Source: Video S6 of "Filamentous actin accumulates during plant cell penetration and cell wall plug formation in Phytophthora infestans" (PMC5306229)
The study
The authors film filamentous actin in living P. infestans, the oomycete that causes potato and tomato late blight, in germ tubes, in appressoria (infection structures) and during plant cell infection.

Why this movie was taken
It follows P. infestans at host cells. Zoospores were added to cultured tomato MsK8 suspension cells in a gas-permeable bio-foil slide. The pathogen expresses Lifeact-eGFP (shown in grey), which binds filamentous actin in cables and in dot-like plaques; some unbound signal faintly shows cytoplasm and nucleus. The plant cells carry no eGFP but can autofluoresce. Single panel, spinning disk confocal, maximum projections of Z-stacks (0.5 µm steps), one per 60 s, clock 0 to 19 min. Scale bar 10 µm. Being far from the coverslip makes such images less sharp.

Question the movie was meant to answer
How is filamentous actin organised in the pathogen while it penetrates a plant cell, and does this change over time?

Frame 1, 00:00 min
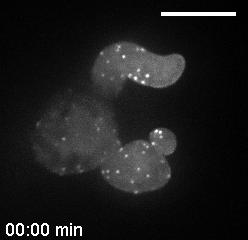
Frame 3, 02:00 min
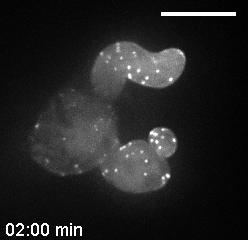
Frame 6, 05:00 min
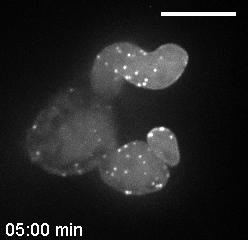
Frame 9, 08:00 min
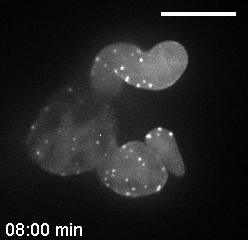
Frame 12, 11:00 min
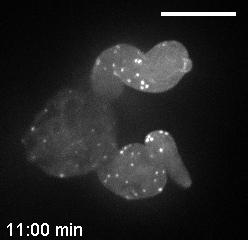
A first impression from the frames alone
The breakout site may carry actin twice: a failed early pulse, then the band that precedes the bud. Seen: the transient Lifeact-eGFP rim at 03:00 is brightest on the same part of the lobe's end where the short band forms at 10:00 and the bud emerges at 11:00. By eye the positions agree within roughly half a micrometre along the cortex, and a weak cortical trace seems to remain there at 05:00. The notes treat the rim as part of general lobe swelling. Inference: the site could have been selected about 7 min before breakout, with a first actin pulse that only swelled the lobe and a second, tighter one that focused it. That would suggest site memory or repeated attempts against a resisting wall. The early rim is broad, and at 02:00 it is centred higher on the end, so chance overlap is possible.

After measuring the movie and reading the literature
Early actin flash overlaps the later breakout site
In the one breakout filmed, a broad flash of actin covered the future exit spot seven minutes before the hypha of the potato-blight microbe pushed out a bud, but the flash was so wide, and began so far from that spot, that chance overlap with an ordinary growing tip cannot be excluded.

What cannot be tested comes first. This is one breakout in one movie; none of the four other movies opened shows a penetration, no host wall is visible over time, and frames are a minute apart. Whether the early actin was a failed attempt, or marked the site, stays open.

The overlap itself is real, in 1 of 1 breakout. A hypha of the late blight pathogen swells at its end for ten minutes and then pushes out a bud through a short actin band. A contour kymograph puts the rim maximum at 03:00 and the band maximum at 10:00 about 0.25 µm apart; bright-pixel centroids are 0.5 µm apart. Site ratios are 1.54 and 1.38 against 0.96 +/- 0.035 on quiet cortex. The refuter, a 03:00 maximum clearly away from the bud, is not met. A small dot marks the site at 05:00 (1.28), but nothing is there at 04:00 or 06:00-09:00.

The meaning is weak. Only one of three rim frames peaks at the site. The rim begins on the upper shoulder, which moves 0.82 µm from 01:00 to 04:00 while the future exit moves 0.07 µm, as expected of a growth cap (inference). By 03:00 it lights 44% of the end, so a match within 0.5 µm would arise by chance in about 47% of cases, and within 0.25 µm in 26%, allowing three frames and uniform placement. Rim and band also lie at different depths inside the outline, so they may differ in z. Two other crescents at 14:00, in hypha I and on this lobe's lower edge, gave no outgrowth (0 of 2), though both contain or may contain plaques and follow-up was only 5 min, shorter than the 7 min lag.

Against my preference, the strongest 03:00 maximum and the 05:00 dot sit at the future site and not where growth is fastest. A repeated response to one contact fits this. In one appressorium on glass, plaque-free contact actin falls from 239 to 145 and returns to 203 without breakout, with a flat control. PMC9187236 shows that contact asters occur in unsuccessful attempts, and that laser-induced asters form and dissolve within a minute. So a second pulse at a contact would be a new case of known behaviour.

The source paper reports the band (Fig. 7b; 4 of 4 events) but its panels skip the early rim. What is left as new is a single positional coincidence. Many breakouts filmed every few seconds with a wall stain would decide.

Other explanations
1. Two contact-driven actin responses at one mechanical contact, the second ending in breach; about 23%. For: positions agree to 0.25-0.5 µm. In other4 the plaque-free centre of the contact aster falls from 239 (06:00... frame 7, clock 03:00) to 145 (frame 18, 08:30) and recovers to 203 (frame 30, 14:30), while the cell body stays 72-77; so actin can recur at a contact without breakout, 1 of 1 such movie. PMC9187236: asters formed by laser stimulus assemble in about 15 s and disperse in about 29 s, and asters occur in unsuccessful attempts on dead MsK8 cells. Against: no wall is visible over time, and the rim is not aster-like.
2. Site selected about 7 min early, with memory; about 10%. For: same position plus the 05:00 dot (1.28). Against: nothing at 06:00-09:00 in 4 of 4 frames; one event; chance not excluded; the dot may be a plaque (inference).
3. Projection, focus or display artefact; about 7%. For: different depth inside the outline and a general brightness rise at 02:00. Against: rim-to-interior ratios stand out from quiet frames and the neighbouring part does not shift.

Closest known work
PMC5306229 (opened): same movie and the second band; it does not describe the early rim. PMC9187236 (opened in passages; nearest other work): contact-site actin asters in the same species and reporter, including 4 observations of unsuccessful attempts on dead MsK8 cells and 1 penetration with actin peaking about 1 min after breach; no two-pulse history at one site in the passages found. PMC5657071 (opened in passages): the MsK8 infection system, no actin timing. PMC2684639, PMC4860496, PMC7098657 (abstract openings only): apical F-actin in tips of other organisms. Left as new: only that, in one event, an earlier broad rim covered the later exit position.

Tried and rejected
Two polar kymographs about a fixed centre: the first centre was off the lobe, the second missed the known band, so neither negative was used. Whole-contour peak picking in frames 2, 3 and 5 locked on to a plaque at y 82-84; replaced by y-binned and restricted measures. Curvature does not predict the exit: the sharpest point lies higher (y 51-55, frames 2-6). A persistent trace was not found at 06:00-09:00. In a check the box percentile for other4 could include plaques and the right tip of other6 left its box; the plaque-free and tip-tracked repeats replace them, and the right tip is dropped. Outgrowth IV shows only a faint smooth rim as it elongates (a check picture), not scored. Searches on pulsatile tip actin, repeated attempts, site memory and slicing gave no closer match.

